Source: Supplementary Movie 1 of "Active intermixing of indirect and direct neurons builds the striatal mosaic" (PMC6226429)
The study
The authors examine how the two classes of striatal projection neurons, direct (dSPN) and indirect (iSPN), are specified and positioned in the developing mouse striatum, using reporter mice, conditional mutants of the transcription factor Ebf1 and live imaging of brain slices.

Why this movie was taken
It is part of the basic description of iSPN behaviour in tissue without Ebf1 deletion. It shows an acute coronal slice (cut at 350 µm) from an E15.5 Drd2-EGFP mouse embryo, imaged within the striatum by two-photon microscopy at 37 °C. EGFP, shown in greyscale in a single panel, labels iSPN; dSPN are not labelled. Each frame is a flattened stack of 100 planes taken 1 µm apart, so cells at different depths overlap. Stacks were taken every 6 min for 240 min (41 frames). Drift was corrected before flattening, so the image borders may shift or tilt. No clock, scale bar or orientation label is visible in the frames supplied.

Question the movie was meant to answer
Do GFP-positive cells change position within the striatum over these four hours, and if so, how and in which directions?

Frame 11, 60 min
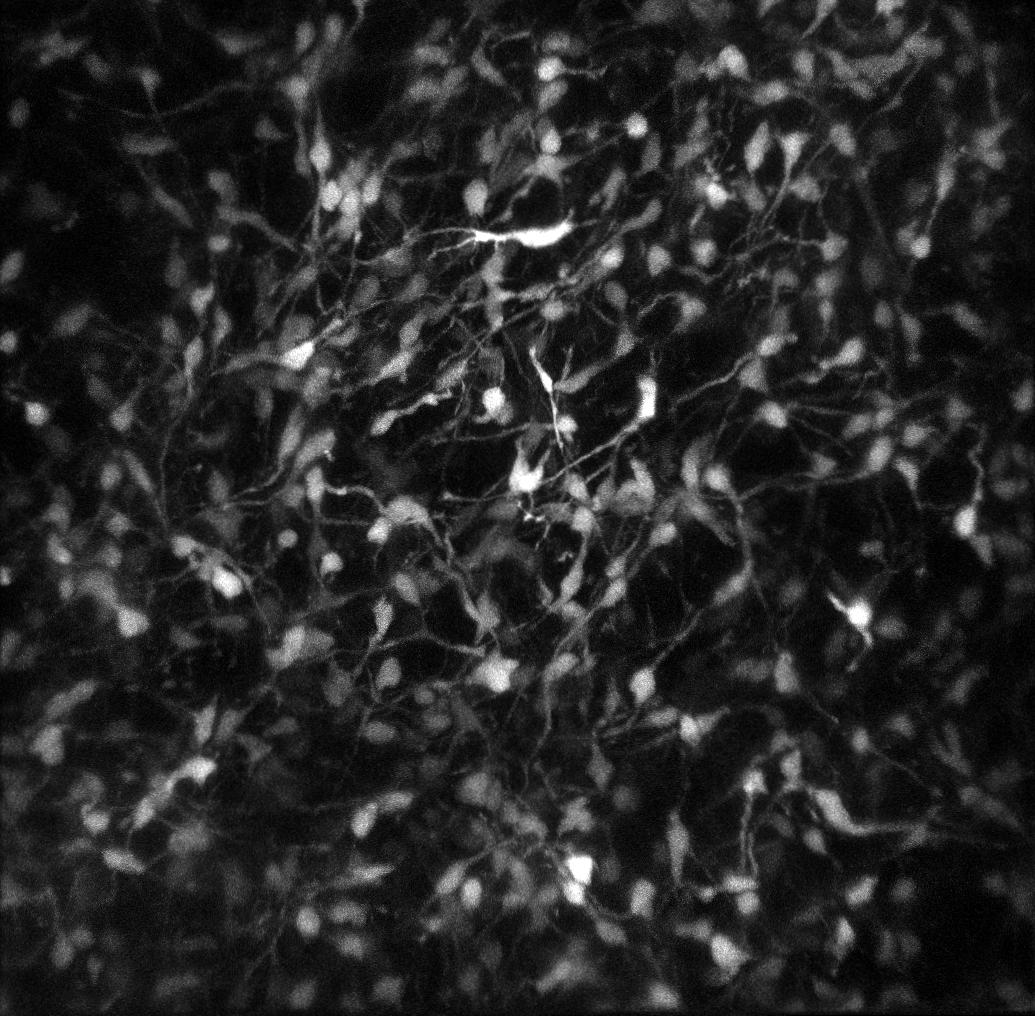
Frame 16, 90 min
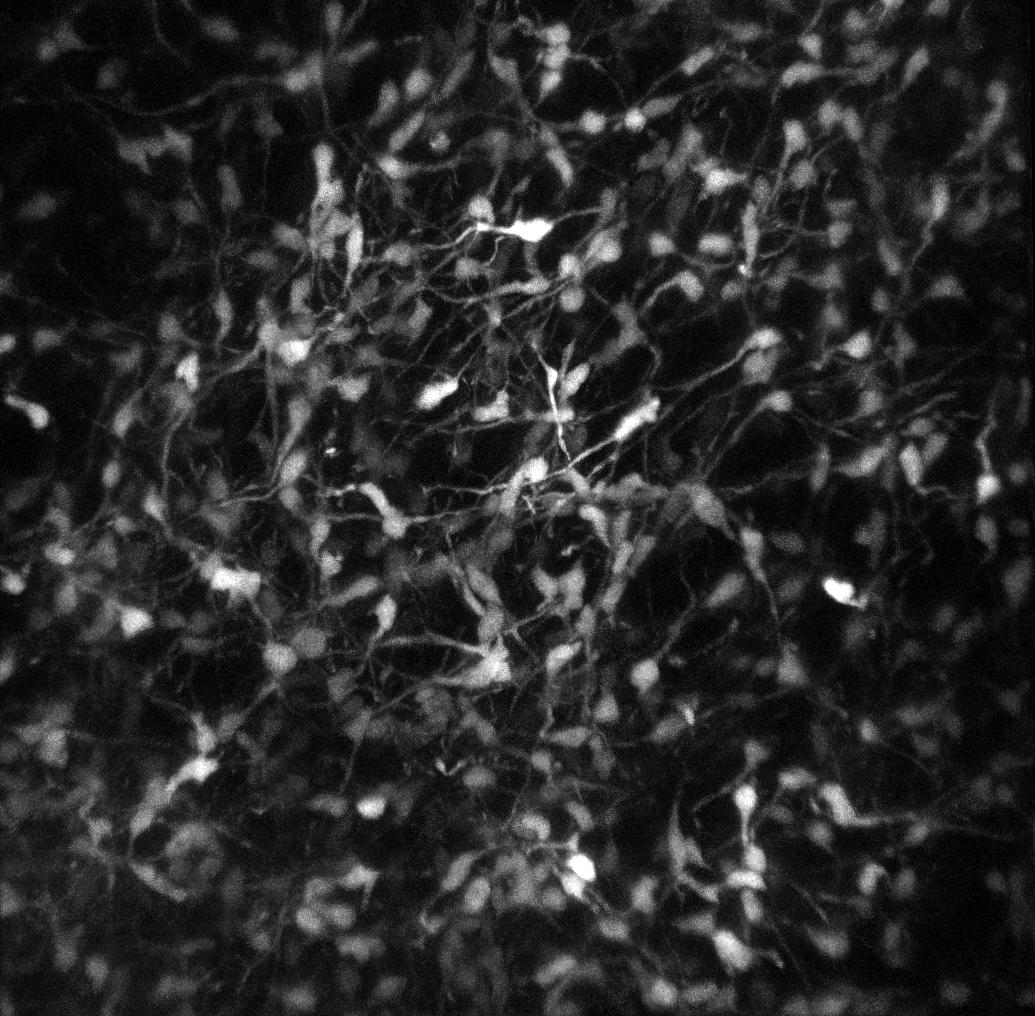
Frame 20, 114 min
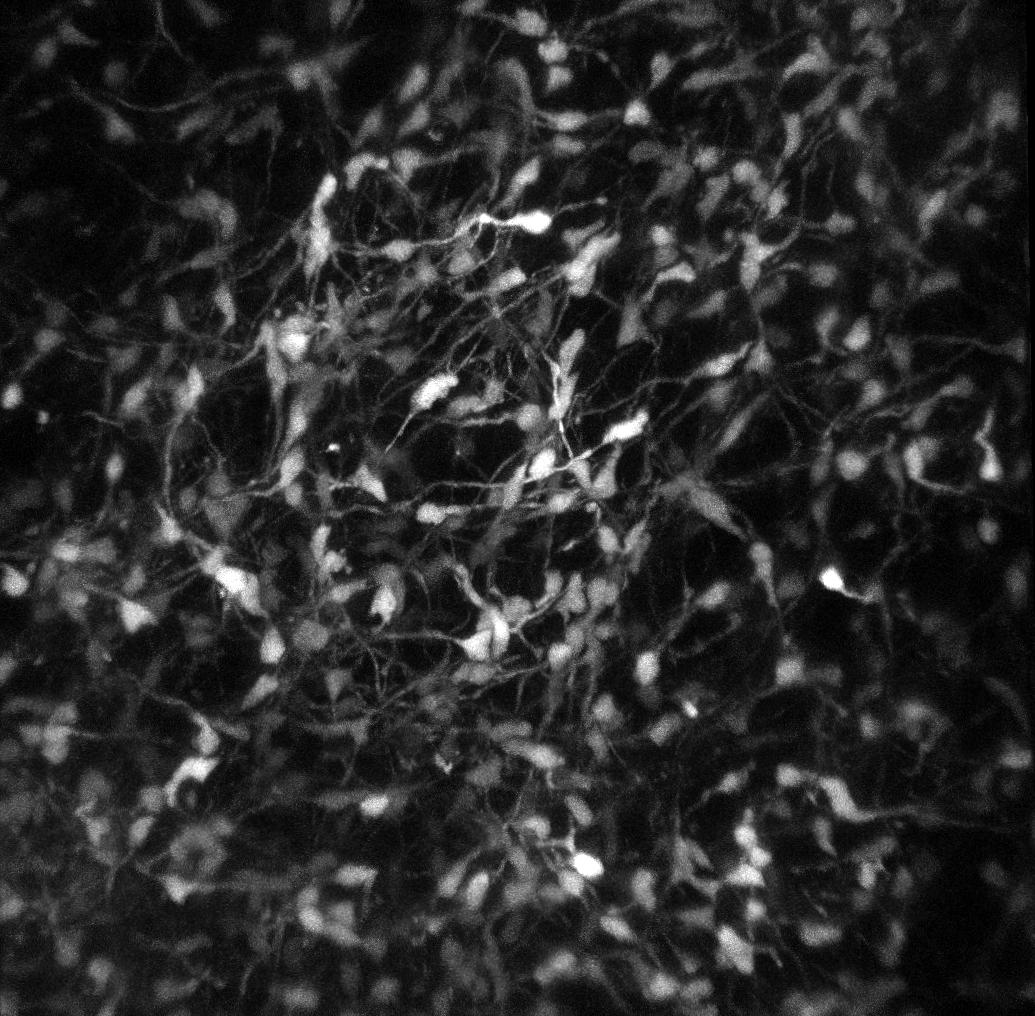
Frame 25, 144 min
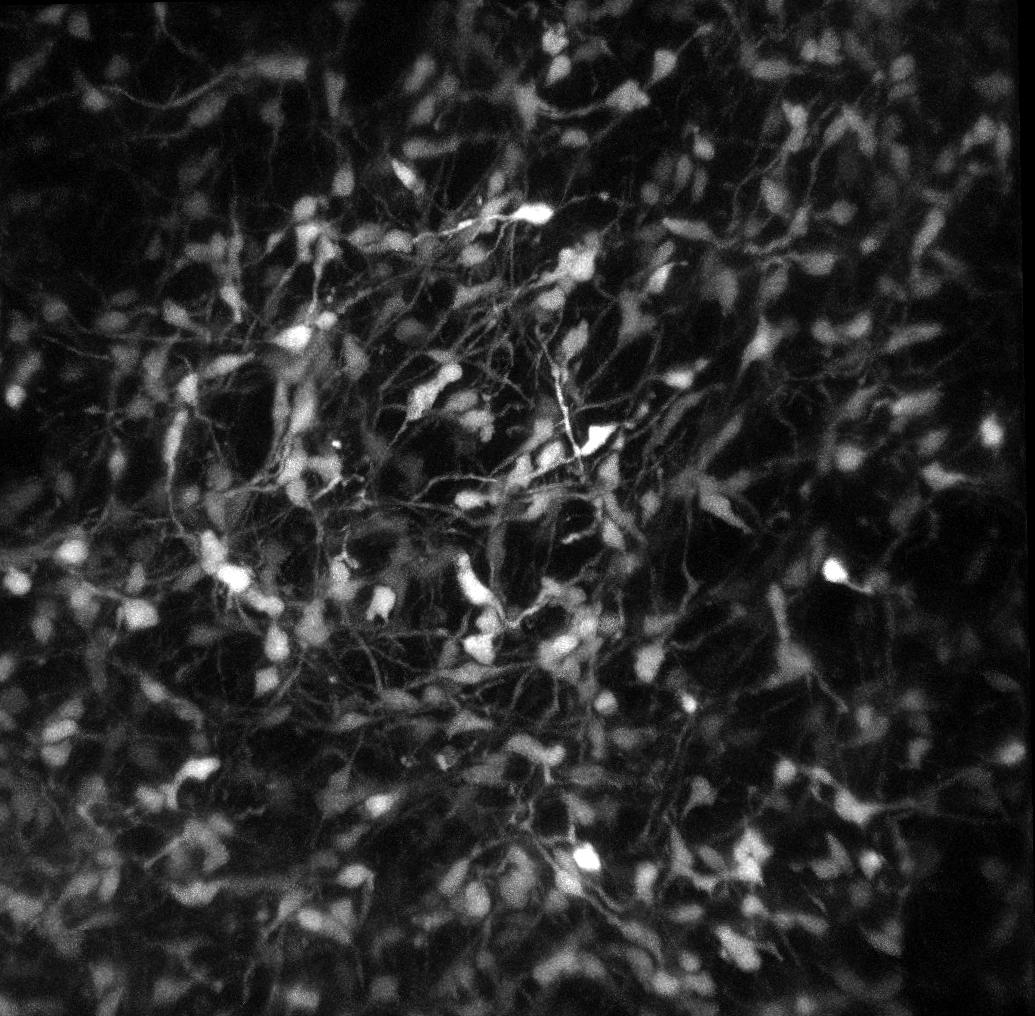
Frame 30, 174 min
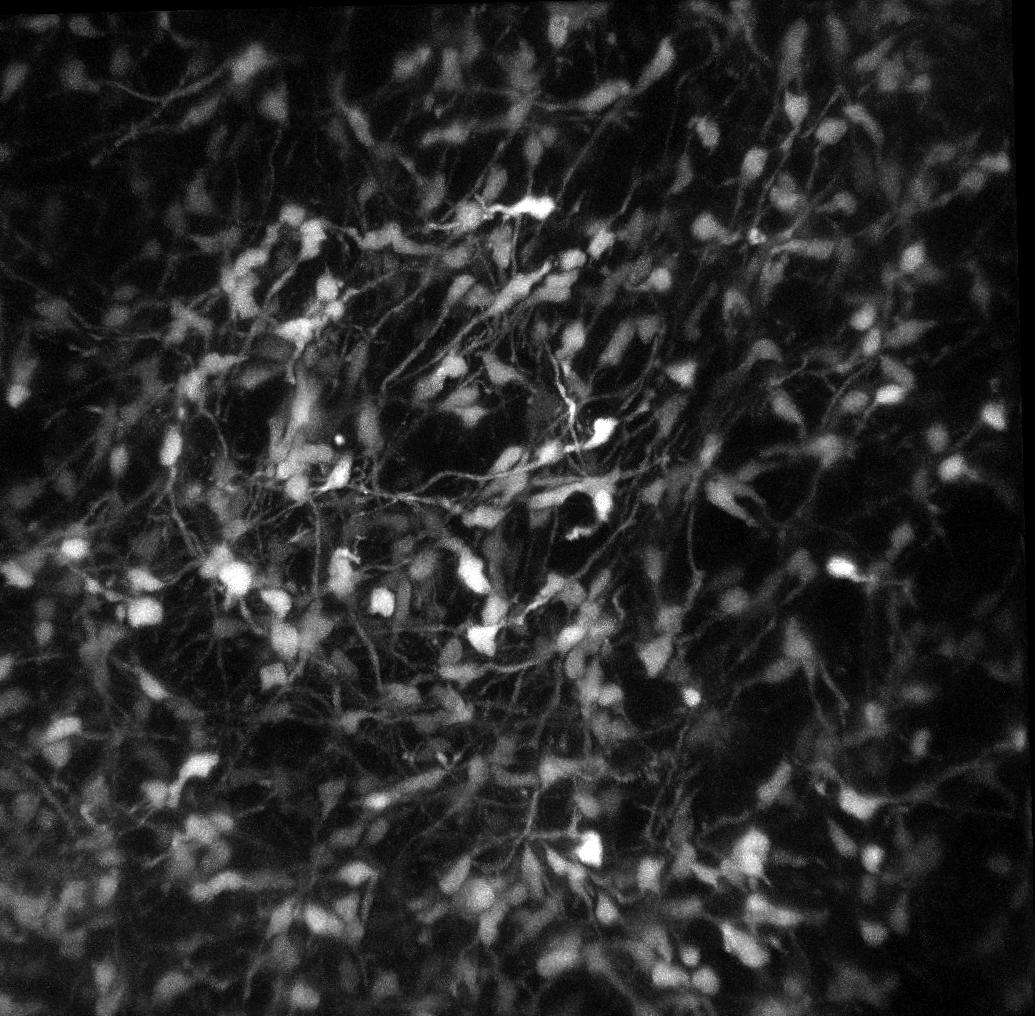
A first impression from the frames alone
An iSPN arrives by one step, builds a tapered process back along its path, then loses it without moving. Seen in frames: between about 60 and 90 min the soma advances into its process and becomes compact. At 96-102 min it is fuzzy with short protrusions, and a faint process appears on the side it came from. By 114-132 min that process is a long, tapered extension and the soma is teardrop-shaped toward it. By 144-150 min the process is much less evident, the soma has barely shifted, and later it looks lumpy. The notes record the arrival, the process and the stretching as separate items, not as one possible sequence. Inference: this could be an attempted polarity reversal that was built and then abandoned in under an hour, so stretching toward a process need not commit a cell to translocation. An early axon left at the rear, a second cell beneath, or a depth change could look alike.

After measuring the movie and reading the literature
Neuron's thick forward process appears, then fades
One young striatal neuron fattens a thin process for about half an hour and then loses it while staying put; the process points ahead of the cell, so it is not a failed U-turn, and a second overlapping cell cannot be ruled out.

One cell was followed (n = 1, one movie). The key test, whether it is a single cell throughout, came out partly against my reading after 144 min, and the unflattened stack and a nuclear or centrosome marker are not available.

The shapes the first reader saw are real. A bright cell left of centre is compact at 90 min, fuzzy at 96-102 min and teardrop-shaped with a long tapered process at 114-132 min. The front of the body reaches 83 px at 126 min from 39 px at 90 min, then falls to 64 px at 144 min and 29 px at 198 min; proximal process contrast rises from 14-32 to 201 and is 28 by 174 min. The centroid goes about 4 um forward and back, net about 3 um, with a scale read from Fig. 3b.

The direction was misread. A bead and kinked process lie here before the soma; at 48 min a thin process grows from the bead to the lower left and swells at its far end; the body then arrives from the upper right. Its travel before fusing with the bead is 59 deg down-left, and the later process is at 49 deg in the same sense. The process is therefore ahead of the cell. The lower-left swelling was drawn back at 78-90 min toward a body that moved only about 7 px. The loss was also slower than stated: the thick base thins from 138 min and the fine process remains until about 162-168 min.

My best reading, about 50%, is abortive leading-process exploration: two forward processes tried and both lost. The body is continuous to 138 min (valley 0.93-0.99). Afterwards the front lobe dims from 222 to 118 by 186 min while the rear lobe and the field stay steady, and the valley deepens. Two overlapping cells therefore remain a serious rival at about 33%.

In the three other movies there was no clear repeat in the crops viewed and one ambiguous look-alike, so nothing is claimed about iSPN in general.

The paper reports saltatory migration with direction changes from soma tracks and leaves out cells displaced under 50 um. Fig. 3, Fig. 7 and Fig. S3 show somata and vectors, not process fate. In cortical interneurons, losing one leading branch before a step, swelling dynamics and brief reversals are known. What is left is one possible iSPN example of known behaviour. Cause and mechanism are untested.

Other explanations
(a) Two overlapping cells, about 33%. The tapered cell lies in front and fades or leaves, while a second round cell stays behind. For: rear lobe steady at 182-206 while front lobe falls 222 to 118 at 138-186 min; valley deepens from 0.97 to 0.75; narrowest width between lobes falls from 15-17 px to 6-7 px; thresholded signal over global brightness goes from about 1300-1500 to about 2000, then 1070. Against: no dark gap at 90-138 min; front edge of the body shortens rather than only dimming (64 to 29 px).
(b) Front part of one cell leaves in depth, about 10%. For: same selective dimming. Against: the stack spans 100 um; the process has not returned at 198-204 min.
(c) The first reader's reversal: the lower-left lump is the soma, so the later process is at the rear, about 5%. For: lump and body have similar maximum inscribed width at 66-78 min (16-17 v 17-18 px), and the lump's 78-90 min jump resembles nucleokinesis. Against: the lump appears at the end of a newly grown thin process where no soma was seen, and is smaller and dimmer at 78 min (442 v 691 px; 173 v 239).
(d) Early axon that transiently thickened, about 2%. For: the thin neurite outlasts the dilation. Against: not visible before 90 min or after about 170 min.

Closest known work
Nearest: PMC10695954 (opened, passages). In cortical interneurons the leading process splits, one branch is stabilised and the other retracts before nucleokinesis, usually with mild direction change; branches from soma or swelling can give reversals. Same: one forward process lost and another about 18 deg away used. Left as new: only that one iSPN may do this, and that here the second process is also lost without a completed step.
PMC7642122 (opened, passages): interneurons repeatedly extend and retract branches; control swelling duration 11.3 min, soma-swelling distance 13.1 um. Differs: culture, cell type; dilation here is longer and no step follows.
PMC11412908 (opened, passages): control MGE cells show frequent, very short polarity reversals. Differs: cell type, centrosome-labelled.
PMC5532600 (opened, passages): review; dilation or swelling is normally replaced by the nucleus.
PMC3236753 (opened, passages): multidirectional migration of neonatal interneurons; process fate not found in the passages read.
PMC6226429 (source, opened): soma tracks only. Three striatum searches returned no iSPN process-dynamics paper; this is a limited search.

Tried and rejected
Reversal: process and pre-fusion travel agree within about 10 deg, and order of appearance fits. Complete loss at 144-150 min: thin part visible to about 162-168 min. Drift or repeats. Field-wide dimming as the cause of fading: p95 steady. Signal conservation as a test of resorption: not conserved, and saturation and flattening make it undecisive. Soma v swelling by width: too similar. Two-cell test by valley and lobe brightness: one body to 138 min, against one body after 144 min, so the one-cell probability was lowered from 65% to 50%. Movie 2 look-alike not counted.

